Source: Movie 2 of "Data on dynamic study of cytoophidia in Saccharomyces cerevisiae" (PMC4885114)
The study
Cytoophidia are filamentous structures formed by certain metabolic enzymes. The authors film living budding yeast expressing one of six filament-forming proteins fused to GFP, then track the fluorescent foci and filaments to analyse their dynamics.

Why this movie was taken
It is the raw recording for one of the six proteins, Asn1p ("asparagine requiring"). The only signal is Asn1p-GFP, shown in greyscale; brighter means more GFP. The strain comes from the yeast GFP clone collection. Cells were grown for 24 h at 32 °C to stationary stage, diluted in PBS, left as a single layer on a glass-bottom dish for 30 min and imaged live at room temperature on a laser-scanning confocal microscope (63X objective). There is one panel with many cells. Frames were recorded every 1.29 s for about 10 min; the printed clock runs from 0.00 to 601.14 s. The movie was cropped and compressed. Scale bar 10 µm.

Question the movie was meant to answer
How do the Asn1p-GFP structures in living yeast cells behave over about 10 min?

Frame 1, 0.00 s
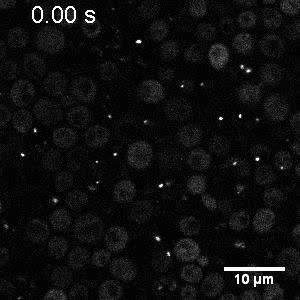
These are budding yeast in stationary phase, and the experiment follows how they store and handle one metabolic enzyme, Asn1p, an asparagine synthetase that makes asparagine from aspartate, using glutamine as the nitrogen donor and ATP. In growing yeast the enzyme is mostly spread through the cytosol. Other work shows that when nutrients run out, Asn1p and several other enzymes gather into foci and filaments, the cytoophidia, which may store the enzyme or tune its activity. The movie asks how those assemblies move and whether they persist over ten minutes.

At the start, the population is split. Most cells, about 4 µm across, hold Asn1p-GFP as a dim, diffuse cytosolic pool, and some have a darker interior that is probably the vacuole, which excludes the enzyme. A minority have concentrated it into compact assemblies, usually one per site, under about 1 µm long, and a few slightly elongated like short filaments. Many of these lie in surroundings almost as dark as background, so assembly has probably drained the free pool in those cells, though cells partly out of the focal plane would also look dim. Brightness also varies among diffuse cells, consistent with differing enzyme levels or depth. One frame cannot show whether assemblies are anchored or mobile.

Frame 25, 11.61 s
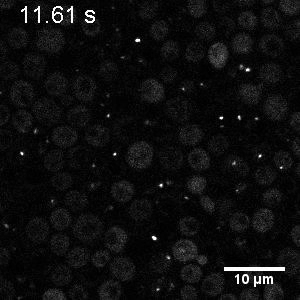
The Asn1p assemblies hold together over these 12 s, and most stay near where they started, but some move within what are presumably their host cells. A focus beside the budded cell shifts about 0.6 µm in small, uneven steps, though that neighbouring cell also shifts slightly the same way. Another climbs about 0.7 µm in a different direction while nearby cells barely move. Others, including one of a close pair, stay within about 0.2 µm, little more than the cells themselves.

These differing directions and the back-and-forth jitter fit slow, random wandering of a large particle in crowded cytoplasm, with some assemblies probably more confined or tethered. Rocking of unseen host cells could contribute, and nothing here requires motor-driven transport.

Several foci dim and a few weaker ones brighten while most stay bright. Movement through the thin confocal plane explains this better than bleaching or disassembly, since no diffuse pool visibly rises around the fading foci.

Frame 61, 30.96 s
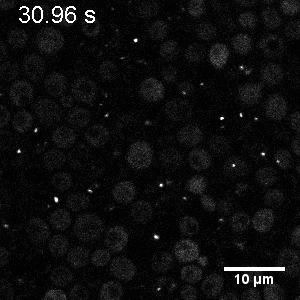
The Asn1p assemblies keep wandering through the cytoplasm, and much of the apparent gain and loss is probably movement in depth. The clearest lateral case has a visible host: in a small cell that retains diffuse Asn1p-GFP, a focus shifts about 1 µm from one edge toward the side while the cell barely moves. That supports motion inside the cell. Rolling in place is less likely, because the vacuoles of neighbouring diffuse cells keep their positions. The host's dim pool also suggests that assembly need not use up all the soluble enzyme.

Elsewhere, a blurred signal beside a faint focus sharpens over roughly 10 s into one of the brightest assemblies, while a bright focus left of the largest bright cell fades almost in place. Neither change brings a visible opposite change in the diffuse pool nearby, so passage into and out of the confocal plane fits better than new assembly or dissolution. Another assembly stays bright and nearly fixed throughout, which suggests differing confinement. Diffuse cells have dimmed by about 6%, so slow bleaching has begun, but it cannot erase one focus within seconds.

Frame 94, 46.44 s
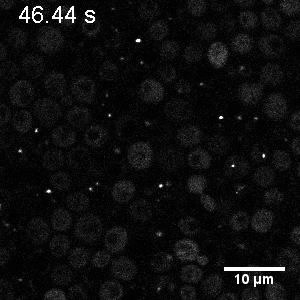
Two Asn1p assemblies near the left side of the field now travel together around the edge of a round, dark compartment about 2 µm across. It is probably the vacuole of their host, which excludes the enzyme. The brighter one moves about 1.8 µm, and its fainter companion slides the same way round the rim. They stay roughly 1.5 to 1.9 µm apart while the line joining them turns by about 60 to 80°, and the short axis of the bright assembly turns with it. The dark compartment stays put, as do the vacuoles of neighbouring diffuse cells. So the pair is more likely sliding through a crescent of cytoplasm around the vacuole than being carried by a rolling cell, although a host spinning in place is not fully excluded. Moving as a unit suggests a shared carrier. In other work, many yeast hold one Asn1p cytoophidium in the cytoplasm and a smaller one in the nucleus (PMC6221361), so the nucleus is a candidate, but no marker here shows it.

Another assembly blurs and dims near 39 to 41 s, then is sharp again at 45 s. Such quick recovery strengthens the case for movement through the focal plane over dissolution. The large bright assembly in the lower centre also blurs as it fades, probably for the same reason, while several others stay bright and nearly fixed.

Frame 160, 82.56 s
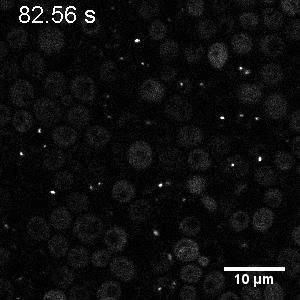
The stored Asn1p persists as discrete assemblies, and most gains and losses still look like excursions in depth. Below the bright oval cell, a blurred focus sharpens into two assemblies about 1.2 µm apart, with both clearest after 76 s. A second faint signal was briefly visible nearby at 53 s, so the second assembly probably entered focus rather than forming or splitting off. In the row of three, the middle assembly fades and recovers twice while its neighbours remain bright. The lower-centre assembly that had blurred is sharp again at 72 to 77 s, then blurs once more by 83 s.

Movement is uneven: one assembly beside a faint small cell, which may be its host, stays nearly put until about 70 s, then shifts roughly 1.1 µm by 76 s. The faint cell does not move with it, so brief release from local confinement is the likelier explanation. Another stays almost fixed inside its dim host.

A focus also becomes sharp in a small cell with diffuse Asn1p. A weak spot there earlier favours refocusing, but local growth from the soluble pool cannot be excluded.

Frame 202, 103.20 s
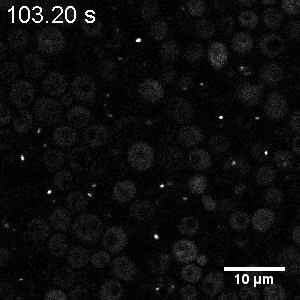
The Asn1p assemblies remain intact, but their freedom to move differs. One beside a diffuse cell travels about 1.4 µm in a nearly consistent direction over the 20 s, while that neighbour barely shifts. At roughly 0.07 µm/s on average, this is far slower than typical myosin-driven cargo transport in yeast, and in other work glucose starvation removes most actin filaments (PMC4811765), so slow drift in the cytoplasm seems more likely. In another pair, the joining line turns by about 40° while the spacing stays near 1.4 to 1.7 µm, again suggesting that two bodies are carried together around a shared organelle. The assembly inside a dim host, by contrast, stays within about 0.3 µm.

Depth excursions continue. The lower-centre assembly is blurred and faint until 99 s, then sharp at 103 s, too abruptly for gradual growth to be likely. The middle assembly of the row of three is lost from view. A focus also appears in a diffuse cell by 93 s and then weakens without an obvious change in its soluble pool, so refocusing remains likelier than assembly and dissolution.

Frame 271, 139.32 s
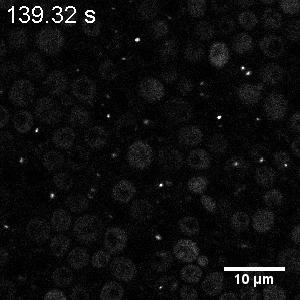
The Asn1p assemblies survive repeated departures from the focal plane. The clearest evidence is the pair below the bright oval cell. It blurs and nearly disappears between about 108 and 121 s, then sharpens again from 128 s as two assemblies, still about 1.2 µm apart. Recovering the same spacing fits two durable bodies moving in depth together, probably in one host, better than dissolution and reassembly.

In the lower right, an assembly turns very bright at 121 s where only faint blur was visible 6 s earlier, and is faint again by 128 s, probably because it crossed the plane quickly. A focus inside the dim host also fades and recovers almost in place, so even laterally confined assemblies can move axially.

Lateral motion remains uneven. One assembly shifts about 0.6 µm by 108 s, pauses, then moves a similar distance around 130 s, consistent with intermittent confinement in the cytoplasm.

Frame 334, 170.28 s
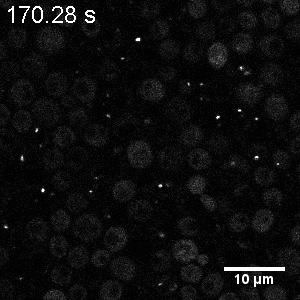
The Asn1p assemblies stay compact while continuing to move and pass through the confocal plane. The clearest lateral motion is at the left: one assembly creeps about 0.4 µm until 160 s, then moves roughly 1 µm within 5 to 8 s and stops. It follows the rim of the same dark, probably vacuolar, compartment, which stays in place. That stop-and-go pattern fits brief escape from local confinement within a crescent of cytoplasm, rather than steady transport or a rolling host. At the right, an assembly shifts about 1.3 µm along the edge of a diffuse cell that hardly moves, so motion inside the cell is likelier than drift of the cell.

The pair below the bright oval cell blurs again by 150 s, then its brighter member sharpens by 160 s. The companion stays fainter at the same 1.2 µm spacing, perhaps because the pair is now tilted.

A new bright focus appears by 170 s, preceded by only faint haze. With no visible diffuse pool feeding it, arrival from another depth is more plausible than assembly.

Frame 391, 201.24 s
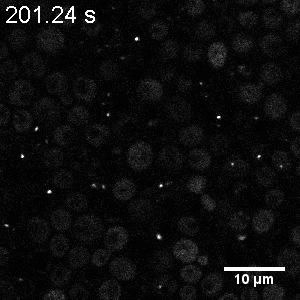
The Asn1p assemblies still behave as durable bodies, and two pairs again move as shared units around a dark, probably vacuolar, compartment. At the left, probably the same pair that turned around 46 s, the brighter assembly runs about 1.6 µm back along the rim in 8 s. Its fainter companion slides in the same sense, so the line joining them rotates by about 50° while they stay 1.6 to 1.9 µm apart. The companion then leaves view and the bright one stalls, blurring near 186 s and later recovering.

Beside a diffuse cell, two foci that are dim and blurred around 182 s swing round a second dark compartment. Their joining line turns by roughly 55° by 201 s, mostly after 191 s, while their apparent spacing varies between 1.2 and 1.8 µm. A third focus seen more than 2 µm away at 170 to 178 s lies in the adjoining small cell and is not part of this pair. Both members again move the same way, as expected for bodies carried around one organelle; independent wandering would not keep them in step.

The pair below the bright oval cell fades while the lower-centre assembly sharpens, so these changes are not synchronous across the field, arguing against global focus drift.

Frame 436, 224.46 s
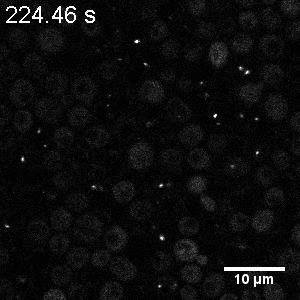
The Asn1p assemblies again outlast their disappearances, so the stored enzyme looks stable over minutes. Below the bright oval cell, the pair is only haze at 201 s, then re-emerges around 220 s and is sharp by 224 s, once more about 1.2 µm apart. Return to that spacing further favours a durable pair moving in depth, probably within one host, over repeated dissolution and assembly.

The pair beside the diffuse cell slides together by about 1.2 to 1.6 µm around its dark compartment by 217 s, then partly swings back, staying about 1.5 to 2.0 µm apart. The left member is bright by 208 s and dim again at 224 s. This reversible swing within one arc fits two bodies tied to a shared structure in a narrow band of cytoplasm, and argues against steady directed transport.

Nearby, a bright assembly fades almost in place after 205 s and is nearly lost by 217 s. No diffuse pool visibly rises, so axial departure remains likeliest, although a small, rapidly diluted release could escape detection.

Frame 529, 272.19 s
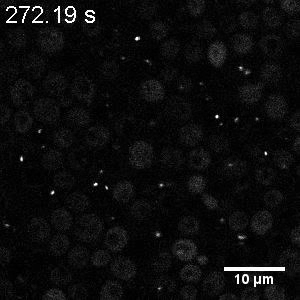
The Asn1p assemblies still behave as long-lived stores, and their position in depth probably governs which ones are visible. At the left, one turns bright between 224 and 232 s where there was only faint haze, then stays within about 0.5 µm for 40 s and is bright for nearly all of it, with one short dip near 244 s. Abrupt arrival followed by a plateau fits movement into the confocal plane better than gradual growth. The middle member of the row of three is bright at 226 to 237 s, vanishes for only a few seconds near 240 s, flickers back dimmer at 243 to 246 s and then fades, while its bright neighbours persist.

Movement remains intermittent. At the right, an assembly stays within about 0.5 µm until 255 s, then moves about 1.4 µm toward a diffuse cell that barely shifts, which could be release from local confinement.

Both members of the pair beside the diffuse cell are now sharp, 1.9 µm apart, with a third focus nearby. A shared host could explain the pair, but the third may belong to another cell.

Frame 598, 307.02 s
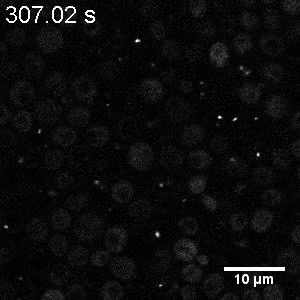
The Asn1p assemblies keep exchanging between visible and hidden depths, and losses in some places are matched by returns elsewhere. Bleaching is real, since diffuse cells have by now lost about a third of their starting signal, but a steady loss cannot produce returns, and field-wide focus drift would act on all cells together. At the lower right, two assemblies about 4 µm apart sharpen by 279 s, stay bright until about 295 s, then fade to haze by 307 s; similar timing could mean one host, but their spacing also allows two cells. At the left, an assembly stays bright until 302 s and is only haze 5 s later. Meanwhile, the middle member of the row of three, largely lost since 279 s, returns by 302 s and is clearly elongated at 307 s, suggesting a short filament now lying in the plane.

The right-hand assembly moves back and forth before shifting about 0.9 µm between 295 and 302 s, favouring intermittent wandering over steady transport. The focus inside the dim host sharpens and blurs again while moving less than 1 µm laterally, which fits continued confinement.

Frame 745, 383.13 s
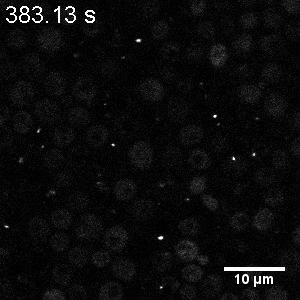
The Asn1p assemblies remain intact, and the large lower-centre one now shows rotation within a single body. Its long axis is steep around 333 s, oblique at 346 s and near horizontal by 359 s, as the body shifts roughly 1.4 µm and stays bright. The axis turns in step with the path, so the body behaves like a stiff, short filament or bundle that slides along a curved surface, probably the edge of the dark compartment beside it.

Inside the dim host, the focus sharpens from haze by 321 s and is very bright at 383 s, while staying within about 1.2 µm. Its right-hand neighbour is nearly lost at 346 s, then recovers close to where it was. Another focus, left of the largest bright cell, is sharp at 321–333 s, dims near 341–346 s, is sharp at 348–355 s and dims again by 359 s. These staggered returns still favour axial motion of durable, locally confined stores. The middle member of the row of three is lost by 359 s.

Near the top, one diffuse cell changes: by about 377 s its Asn1p-GFP is a hazy concentration at one side, while the rest of the cell dims and its vacuole becomes clear. This may be the start of assembly, or the cell tilting so that a different level comes into focus.

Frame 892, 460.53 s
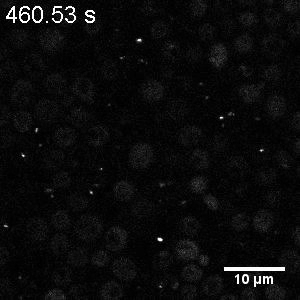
The Asn1p assemblies still mostly persist, but two cells now test that. The focus inside the dim host is bright at 396 s, absent by 409 s and not seen again through 460 s. Axial departure remains likelier, because it vanished within 13 s, it had recovered before, and the host's diffuse signal keeps falling with that of its neighbours rather than rising. Dissolution with dilution below detection is still possible.

Near the top, the diffuse cell with the hazy patch gains a compact spot there at 408–418 s, and again briefly near 459 s. It is the clearest case in which a cell that looked diffuse comes to hold an assembly. The signal from the whole cell in this plane falls no faster than that of its neighbours, so enzyme may be gathering from the soluble pool. Its vacuole came into view at the same time, so a shift in depth is an equal rival.

The dim host's right-hand neighbour wanders, ending about 1.4 µm from its start. The middle member of the row of three slides under a dark compartment by about 419 s, then climbs roughly 1.5 µm by 452 s. The dark compartment is no longer clear there afterward, so in this one case the host itself may have turned.

Elsewhere, the assembly near the top dims at 422 s and is bright again in almost the same place by 435 s. Left of a diffuse cell, a focus returns at about 432 s where haze lay before, favouring refocusing. The lower-centre assembly stays bright, wandering over about 1 µm and returning.

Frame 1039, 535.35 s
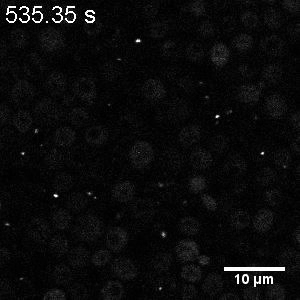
The stored Asn1p still persists as discrete bodies, and two small groups again reappear from depth. At the left, only haze is present at 461 s. One assembly is bright by 485 s, with a fainter companion about 1.8 µm away, blurs at 524 s and is bright again at 535 s, about 1.5 µm farther round its dark compartment than at 497 s. Losing and regaining this brightness within seconds favours axial excursions over repeated disassembly.

To its right, another pair is sharp at 510 s, and by 524 s its joining line has turned by roughly 40° while the spacing stays near 1.2–1.3 µm. Both members slide the same way along their arc, so they are probably held to one structure inside a host, since chance wandering would not keep them in step.

The top assembly nearly disappears at 497–510 s and returns bright by 524 s within about 0.2 µm of its earlier place, so lateral confinement again coexists with axial motion. In the diffuse cell nearby that had gained a spot, the spot is compact again at 475–480 s, then softens to haze from about 490 s. The lower-centre assembly shifts about 0.9 µm overall, ending dimmer and steeper, so tilt or defocus probably explains its dimming.

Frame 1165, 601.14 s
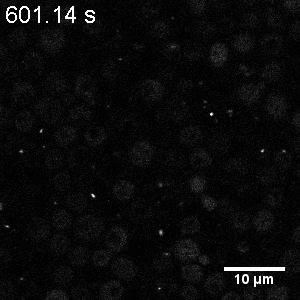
The Asn1p stores end the ten minutes as compact bodies, still moving in local steps. The assembly beside the diffuse cell at upper right stays almost put until about 580 s, then travels about 1.5 µm by 601 s, while the right-hand one wanders over about 1 µm and ends within 0.5 µm of its start. The lower-centre assembly is bright again at 567–579 s, supporting tilt or defocus for its earlier dimming.

The pair left of centre is less certain. One member brightens by 547 s, and its fainter companion is last clear at about 574 s. The bright member then moves toward the companion's place, and from about 586 s a single rod remains, about half as long again as before and holding more signal. That is what fusion would look like, as recorded for cytoophidia in human cells (PMC6220823), but the companion may have left focus while the bright one turned to lie in the plane.

The bright assembly to their left dims at 547–550 s, is bright again at 552–556 s and is then only haze, while the top one is lost after about 595 s. In the diffuse cell near the top, the soft patch sharpens from 557 s into a bright, elongated body that is still present at 601 s. The cell's total in-plane signal rises relative to its neighbours, so at least part of the body must have come from outside the plane; earlier assembly from its soluble pool is still possible. Overall, persistence with confined wandering dominates, without clear directed transport or dissolution.

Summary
Asn1p makes asparagine. Other work shows that when yeast exhaust their nutrients, it and several other enzymes assemble into foci and filaments, possibly to store enzyme or tune its activity. In these stationary-phase cells the population was already split at 0 s: most cells kept Asn1p-GFP diffuse in the cytosol, and a minority held compact assemblies, many in dark surroundings. That fits a report of Asn1p cytoophidia in about 36% of cells after 24 h (PMC6221361). Over 601 s the assemblies jittered, paused and made local shifts of about 1–1.5 µm (70–76, 160–168 and 580–601 s). Two pairs slid back and forth along arcs around dark, probably vacuolar, compartments (about 31–46, 170–178 and 203–223 s), both members moving the same way, and the lower-centre assembly turned as it slid (333–359 s). Assemblies often faded and returned, as did the pair below the bright oval cell (108–128 and 201–224 s), which fits movement through the confocal plane. Diffuse signal fell steadily to about half by 601 s, mainly as expected from bleaching, which also lowers the count of bright foci.

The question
The movie largely answers the question for motion, and partly for persistence. Asn1p assemblies behave mostly as discrete, lasting bodies with confined movement. For well-tracked foci, mean square displacement grew with time to a power of about 0.5, in line with the sub-diffusion (0.38–0.65) reported for six filament-forming yeast proteins (PMC4920916). The lower-centre body was followed throughout, and the left one of the row of three is recognisable from start to end. Rolling cells are an unlikely general cause, because vacuoles in neighbouring diffuse cells stayed within about 0.8 µm, though a host spinning in place is not fully excluded and one host may have turned (419–452 s). Persistence is less certain for foci lost late, including the one inside the dim host, gone from 409 s to the end. A single plane cannot cleanly separate defocus from dissolution. Possible fusion (574–586 s) and possible new assembly (377–601 s) remain unresolved.

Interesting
First, paired assemblies move in step, about 1.2–1.9 µm apart: their angular steps around the dark compartment are strongly correlated, while those in different hosts are not. Many yeast hold one Asn1p cytoophidium in the cytoplasm and one in the nucleus (PMC6221361), so a nucleus pressed beside the vacuole could carry or link both. Confidence is high that they move together and low on the carrier. Nuclear and vacuolar markers would test it.

Second, assemblies pause and then jump within narrow arcs. Starved yeast cytoplasm can become more solid-like (PMC4850707), so this could be caging and escape, with the vacuole leaving only a thin crescent to move in. Confidence is moderate for vacuolar confinement and low for caging. Inert tracer particles and glucose refeeding would separate these.

Third, one diffuse cell near the top, the only clear case among about 60, gained a patch by 377 s, a compact spot at 408–418 s and a bright elongated body from 557 s. The rest of that cell dimmed more than its neighbours. This could be assembly from the soluble pool, but its vacuole came into view at the same time and its in-plane signal later rose, so a change of depth contributes. Confidence is low. Fast volumetric imaging that measures total GFP per cell would show whether the soluble pool falls as the filament grows.

